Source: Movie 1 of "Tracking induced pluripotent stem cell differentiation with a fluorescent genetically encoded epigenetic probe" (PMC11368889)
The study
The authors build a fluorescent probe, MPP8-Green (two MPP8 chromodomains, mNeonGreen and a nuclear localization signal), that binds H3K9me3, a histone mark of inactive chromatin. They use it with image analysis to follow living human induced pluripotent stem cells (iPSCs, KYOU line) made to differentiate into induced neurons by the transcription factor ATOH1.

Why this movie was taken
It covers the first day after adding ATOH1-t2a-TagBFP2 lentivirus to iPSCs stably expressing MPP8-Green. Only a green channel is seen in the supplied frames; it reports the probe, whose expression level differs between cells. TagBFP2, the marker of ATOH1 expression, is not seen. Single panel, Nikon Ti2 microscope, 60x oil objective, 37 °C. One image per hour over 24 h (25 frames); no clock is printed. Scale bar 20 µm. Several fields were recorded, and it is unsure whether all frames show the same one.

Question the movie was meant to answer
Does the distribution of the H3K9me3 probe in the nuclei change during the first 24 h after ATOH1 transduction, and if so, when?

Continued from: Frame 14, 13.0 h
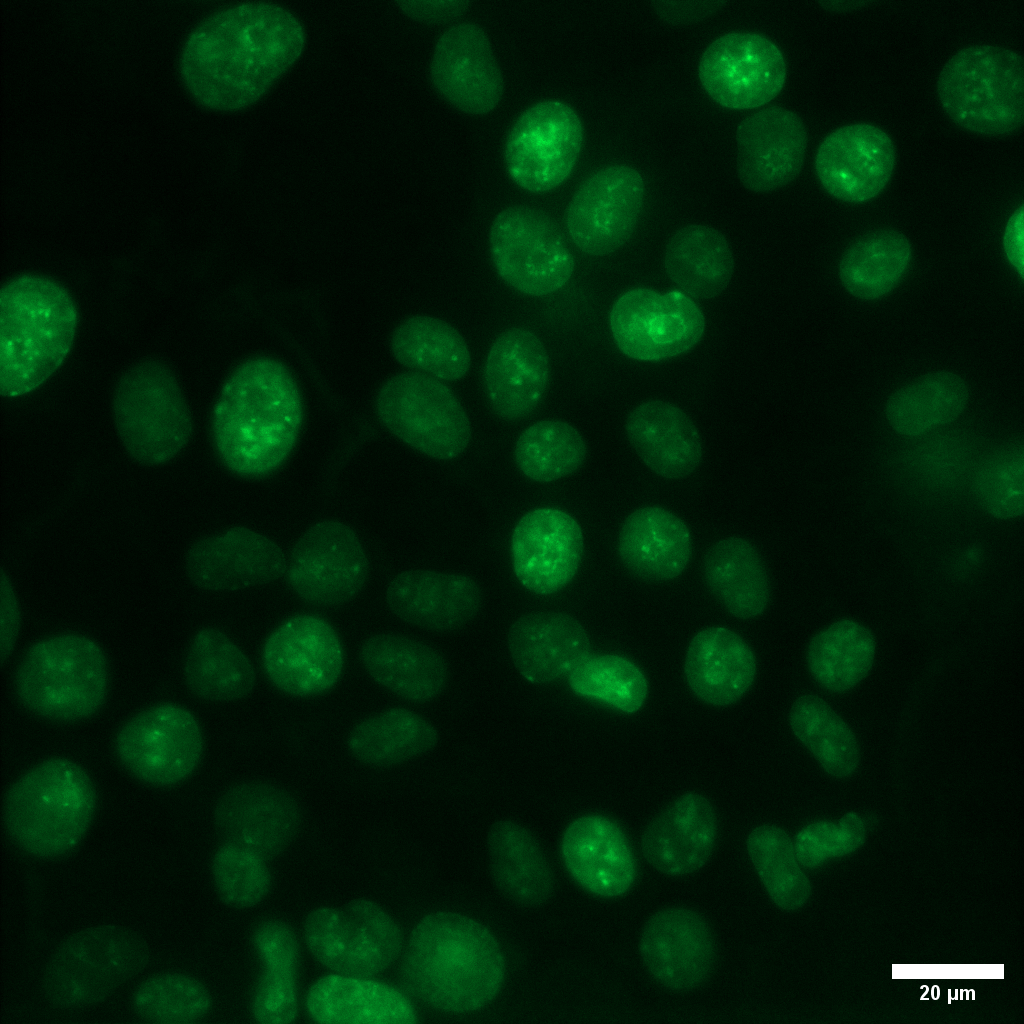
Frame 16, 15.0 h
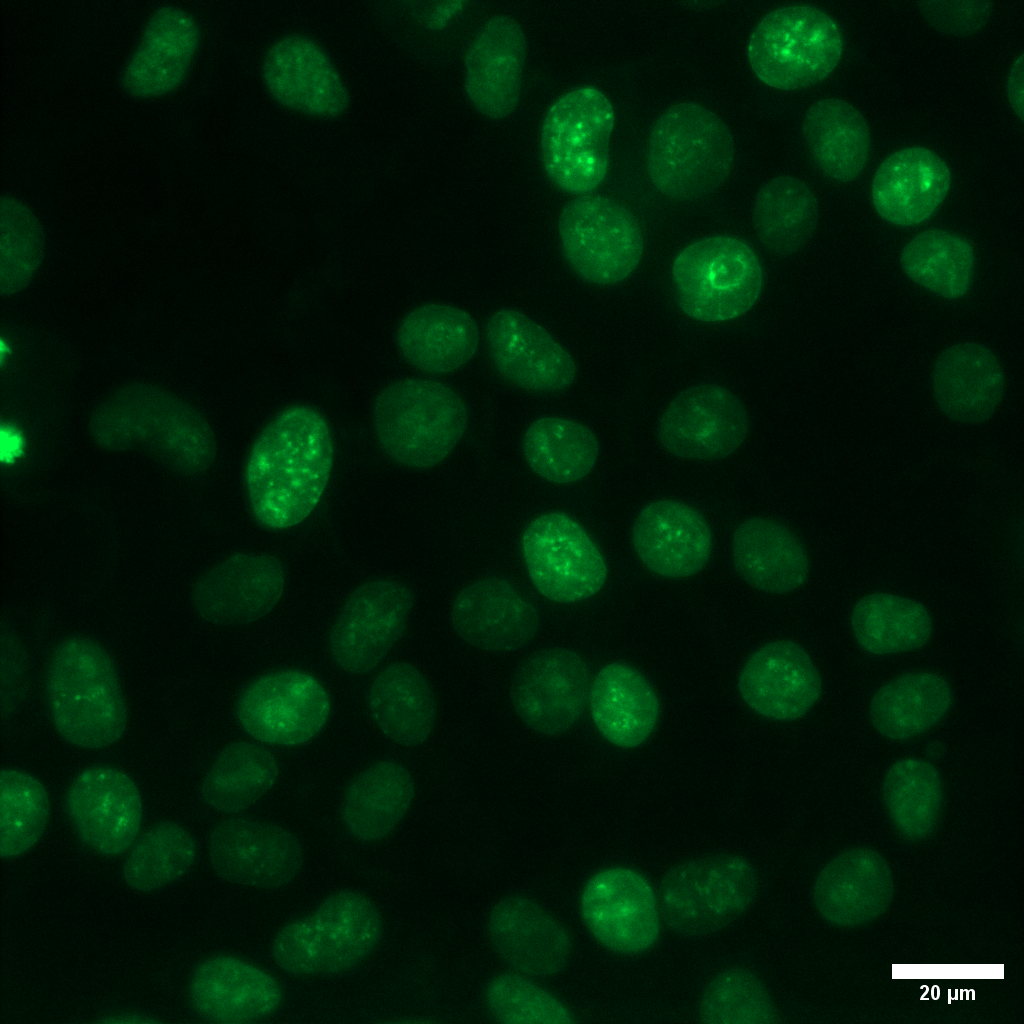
One iPSC now links the mitotic stages I had pieced together from different cells. The large upper-left interphase nucleus of 13 h becomes a faint metaphase-like plate in a cell-wide haze at 14 h, then two nuclei about 26 µm apart with foci at 15 h. MPP8-Green is thus released when the envelope breaks down, and probably re-imported and rebound on exit.

The lower nucleus that had lost its foci is replaced at 14 h by two granular chromatin masses about 25 µm apart, supporting the mitotic-entry reading. At 15 h compact masses at the left edge and a hazy band at the top suggest further divisions.

The lobed daughter at lower right has become oval, so its lobes were transient. A tiny probe-positive body beside it could be a micronucleus or debris. The ringed nucleus loses its notch but keeps its ring, strengthening the perinucleolar reading.

Two probe-rich nuclei, one at left and one in the upper colony, now show many crisp foci. In the left one local contrast rises by about a third between 14 and 15 h with little change in edge sharpness, and its projected area has grown from about 150 µm² at 9 h to 245 µm². Cell-cycle stage is therefore likelier than focus, though an ATOH1 response in that cell cannot be excluded. Most others do not change, so no shared response is evident.

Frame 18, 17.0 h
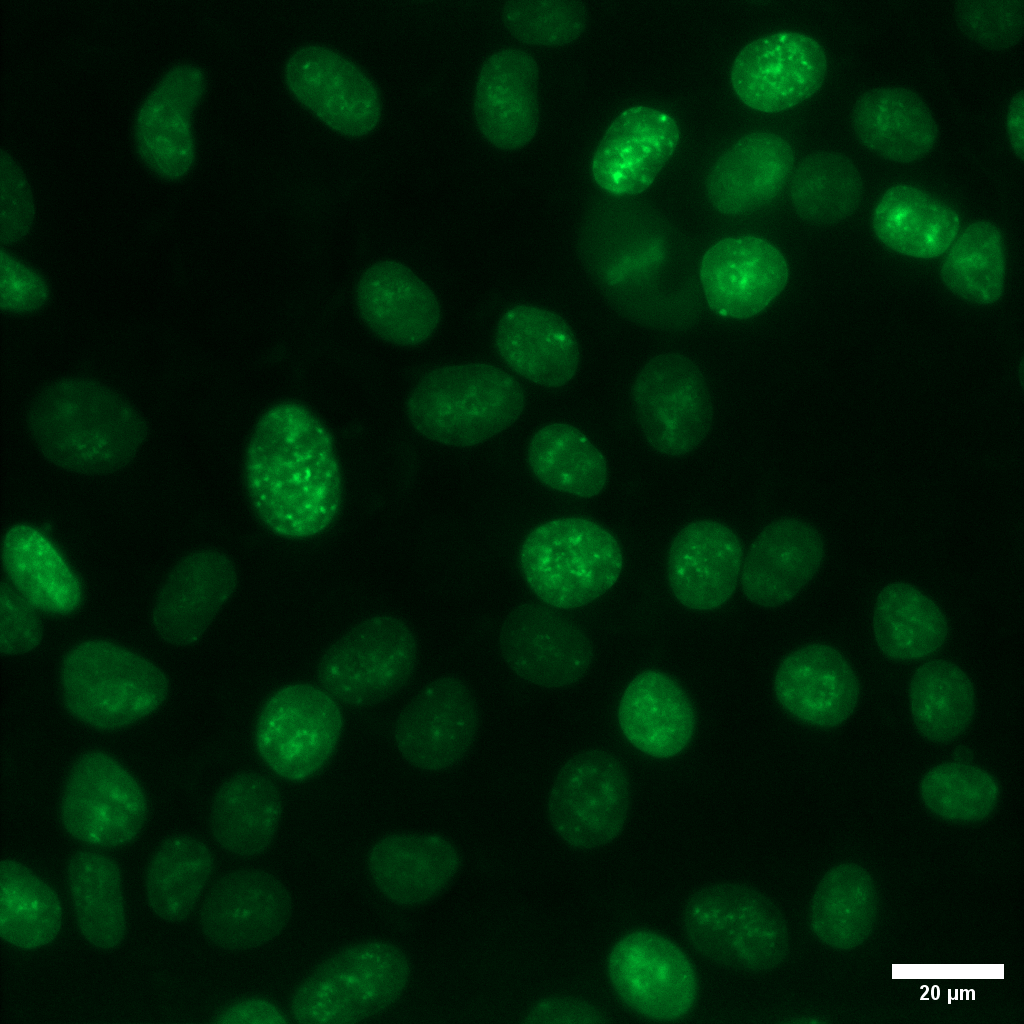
The iPSCs are still entering and leaving mitosis. Below the brightest upper nucleus, a round nucleus with clear foci at 16 h has become a metaphase-like plate in a cell-wide haze by 17 h, so envelope breakdown and chromosome alignment took under about an hour. Its plate is only about 2.4 times as bright as the haze, again fitting weak MPP8-Green binding in early mitosis. The compact left-edge masses are replaced at 16 h by two probe-rich nuclei with foci about 45 µm apart, possibly daughters that have separated rapidly.

The lower-right daughter is lobed again at 16 h and oval at 17 h. Uneven envelope re-formation alone therefore cannot explain its lobes; neighbour or cytoskeletal forces are likelier. The tiny body stays beside it, making a micronucleus somewhat more plausible.

The ringed nucleus shows a smaller ring at 16 h, and at 17 h a faint part of it around a brighter central cluster. The same nucleus has carried this ring for about ten hours while it moved and bent, so a lasting perinucleolar shell seen at changing angle or focus explains it better than repeated rebuilding. The left nucleus keeps its crisp foci and goes on enlarging. Most other nuclei keep foci, with no shared ATOH1 response evident.

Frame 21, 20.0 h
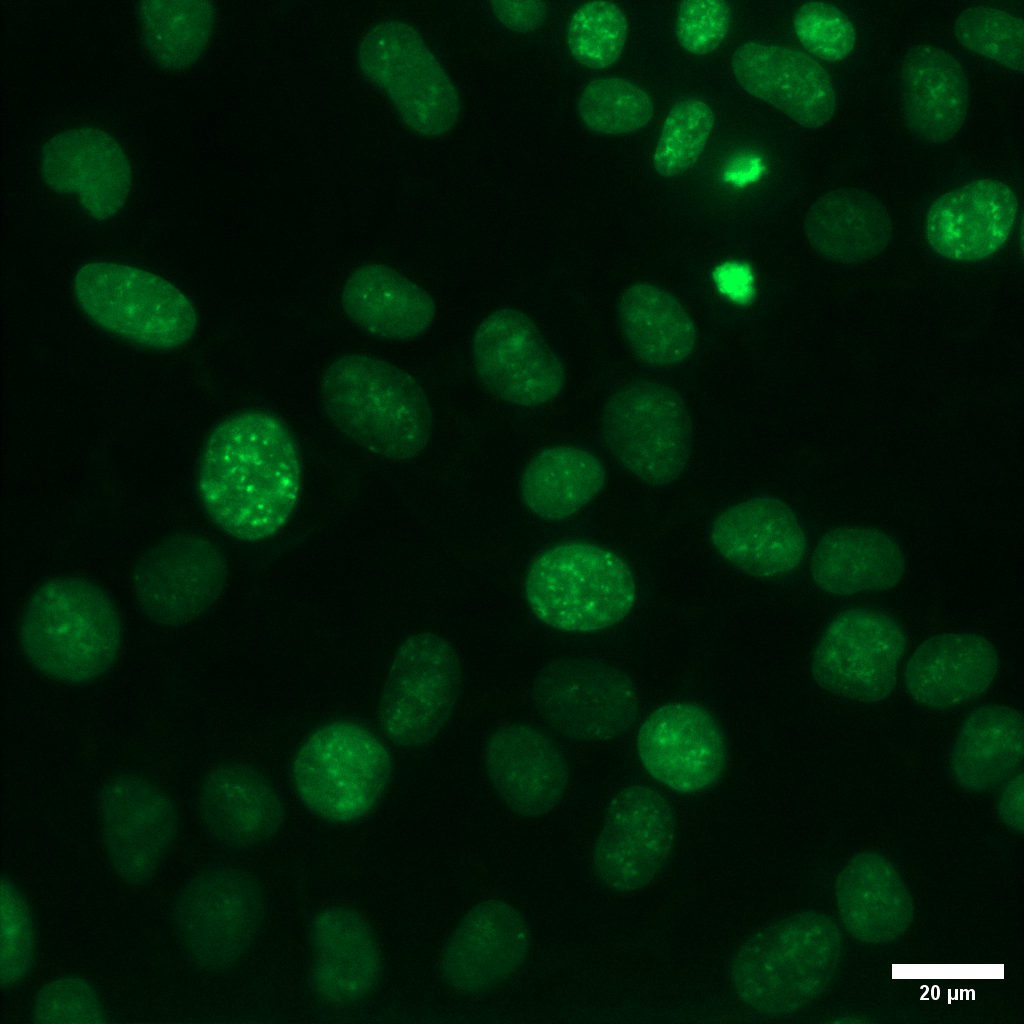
The iPSCs go through a burst of division, and bright probe expressers now show the same mitotic release of MPP8-Green as dim ones. The 17 h plate gives way by 18 h to two nuclei about 24 µm apart. The bright upper nucleus, whose foci had been crisp since about 14 h, becomes a faint metaphase-like plate in haze at 19 h, while another bright focal nucleus nearby becomes blurred haze; by 20 h four small nuclei with crisp foci flank these sites, plausibly two daughter pairs. Low expression therefore cannot explain the faint plates, and crisp foci can precede division rather than signal differentiation. At the lower edge a compact mass at 19 h, then a notched nucleus at 20 h, suggests another division partly outside the field.

The ringed nucleus also divides. Its ring is clear at 18 h, lost at 19 h while the envelope still outlines a smoother nucleus, and replaced by 20 h by compact, probe-rich sister sets 20 µm apart with little haze. A shell of H3K9me3 around a nucleolus would be expected to vanish as the nucleolus disassembles on entry to mitosis, and the bright sets fit rebinding at exit.

The interphase nucleus with many coarse foci at left keeps them while rounding. These divisions show continued cycling, but not whether those cells express ATOH1; no shared heterochromatin shift is evident.

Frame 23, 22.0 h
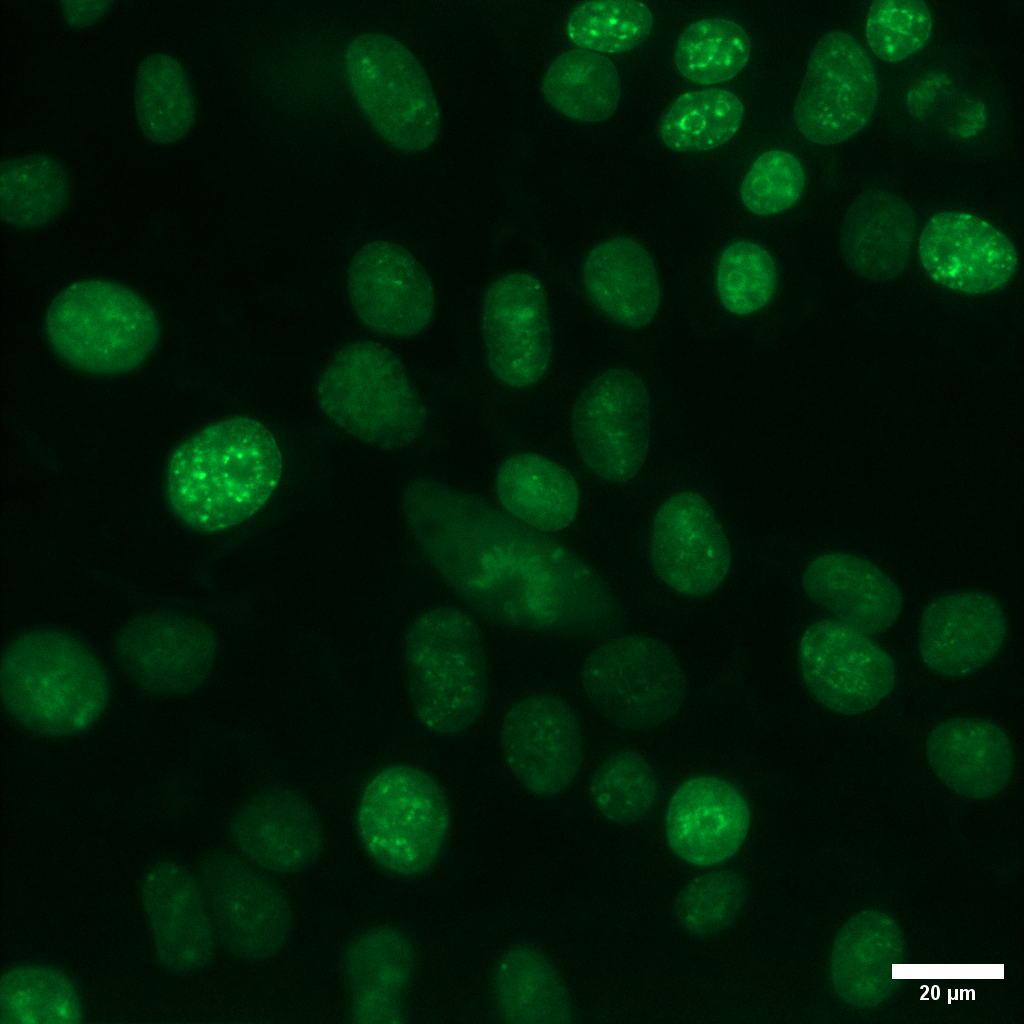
The iPSCs keep dividing, and one central cell now shows chromosomes before alignment is complete. Its nucleus, which grew to about 230 µm² with coarse foci, is intact at 21 h. By 22 h the cell is filled with haze around a horseshoe of chromatin with protruding arms and a few outlying pieces, probably prometaphase. Envelope breakdown has released MPP8-Green, outlining a spindle-shaped cell about 45 µm long, so these iPSCs need not round up fully at this stage.

A lower-centre nucleus becomes plates 17 µm apart at 21 h, then small nuclei with foci at 22 h. At upper right, a notched nucleus gives way to dim chromatin sets only about 8 µm apart, probably in early anaphase. They stand about six times above the remaining haze, between the faint plates and the bright, well-separated sets, as if MPP8-Green were rebinding while sisters part; one cell at one time cannot prove this.

The daughters of the ringed nucleus re-form by 21 h and show interior rings by 22 h, as their mother did. A ring and coarser foci also appear in the neighbouring putative daughters. This fits H3K9me3 heterochromatin reassembling around new nucleoli. Older bright nuclei gain rings or hollows too, so focus may contribute. Dimmer nuclei mostly do not, so this is not yet an ATOH1 response.

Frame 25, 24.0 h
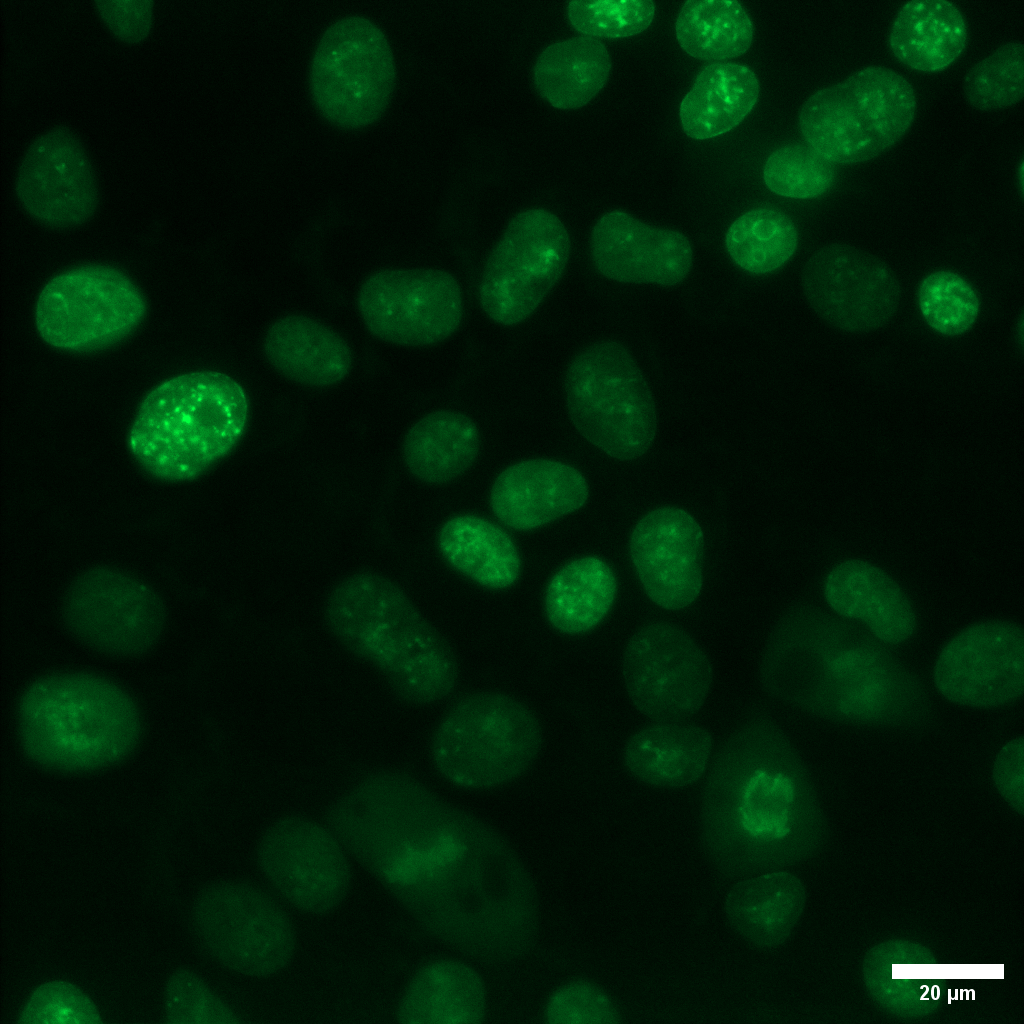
The iPSCs end the first day still cycling, and the central cell now shows MPP8-Green leaving and regaining chromatin within one division. In its hazy prometaphase of 22 h the chromosomes were about 3 times as bright as the cytoplasm. At 23 h they are two compact, probe-rich sister sets about 22 µm apart and more than 15 times brighter than the space between them; at 24 h they are two nuclei with many small foci. This removes the different-cells caveat from 11 h and fits rebinding at exit, though compaction also concentrates probe.

A nearby nucleus, grainy and without crisp foci at 22 h, probably in prophase, gives two dim daughters that move from about 24 to 29 µm apart. At the right edge, a bright nucleus with coarse foci becomes a plate in haze at 23 h, and by 24 h a small nucleus with foci lies there. At 24 h three lower cells fill with haze: one has a plate, one a blurred band and one a chromatin ring, probably a prometaphase rosette or tilted plate. The last was a ringed interphase nucleus an hour earlier.

The left nucleus keeps its coarse foci at about 290 µm² but has not divided. Otherwise heterochromatin follows the cell cycle, with no shared ATOH1 shift by 24 h: the local contrast of the typical interphase nucleus is as it was at 5 h. A small responding group would need TagBFP2 to find.

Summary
In these iPSCs, MPP8-Green reads H3K9me3 chromatin as foci, and sometimes rims or rings, over a diffuse nuclear pool. Its brightness differs between cells, probably because each makes a different amount. Division drove the clearest changes. Faint plates or prometaphase chromosomes in cell-wide haze appeared at 0, 4, 11, 12, 14, 17, 19 and 22–24 h, and compact chromatin sets at 1, 4, 7, 11, 12, 14, 15 and 19–23 h. Several nuclei lost their foci or ring while still outlined (6, 9, 13 and 19 h), and likely daughters or sister sets lay there an hour later. When the envelope breaks down, probe fills the cell and chromosomes are only about 2–3 times brighter. Clear, well-separated sisters are often 15–24 times brighter than the space between them, and daughters regain foci within about an hour. The central cell of 22–24 h showed this sequence from envelope breakdown to exit. Release, rebinding and re-import explain it best.

One nucleus carried a ring from about 6 to 18 h, lost it on entering mitosis, and its daughters formed new ones. This is probably perinucleolar H3K9me3. The crowded colony of 0 h also became a looser sheet, with typical spacing between neighbouring nuclei rising from about 12 to 17 µm.

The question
The movie answers partly. Probe distribution clearly changes during mitosis, from the first frame onward. Between divisions I found no shared shift that can be credited to ATOH1. The local contrast of the typical nucleus rises slightly between 0–3 h and 5 h, as the colony spreads and comes into better focus, then stays level to 24 h. Single bright nuclei did gain crisper foci, from about 14–15 h. The upper one divided at 19 h and so may have been in late interphase; the left one had not divided by 24 h.

This does not rule out an ATOH1 effect. The frames follow one continuous field, but TagBFP2 is not visible, there is no untransduced control, and a small responding minority would be hidden in the average.

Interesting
First, MPP8-Green seems to leave heterochromatin before the envelope opens and return as sisters separate. This may be the H3S10 phosphorylation switch that releases HP1 [PMC5852645]. Staining in mouse embryonic stem cells likewise found H3K9me3 barely detectable in early mitosis and present in telophase [PMC9224986], so a masked or reduced mark is also possible. I am fairly confident of the cycle, less of its cause, since compaction also concentrates probe. Imaging every minute, an Aurora B inhibitor and a chromodomain-dead probe would test it.

Second, interphase nuclei enlarge in projection. Median area rises from about 90 µm² at 0 h to about 130 µm² at 17–24 h, and median length from 13–14 to 15–16 µm. Most of this was present by 11 h, together with the spreading, so flattening is likelier than early differentiation. Z-stacks of nuclear volume in transduced and control cells would separate these.

Third, one left-hand nucleus doubled its area from about 150 µm² at 9 h to 300 µm² at 18 h, gained many coarse foci at about 15 h and kept them to 24 h, with a dark hollow, perhaps a nucleolus, in the last hours. It may be an early ATOH1 responder, a G2 cell or a stressed one. The central cell also grew and sharpened its foci before dividing, which favours G2. TagBFP2, a cell-cycle reporter and H3K9me3 staining of the same cell would help.

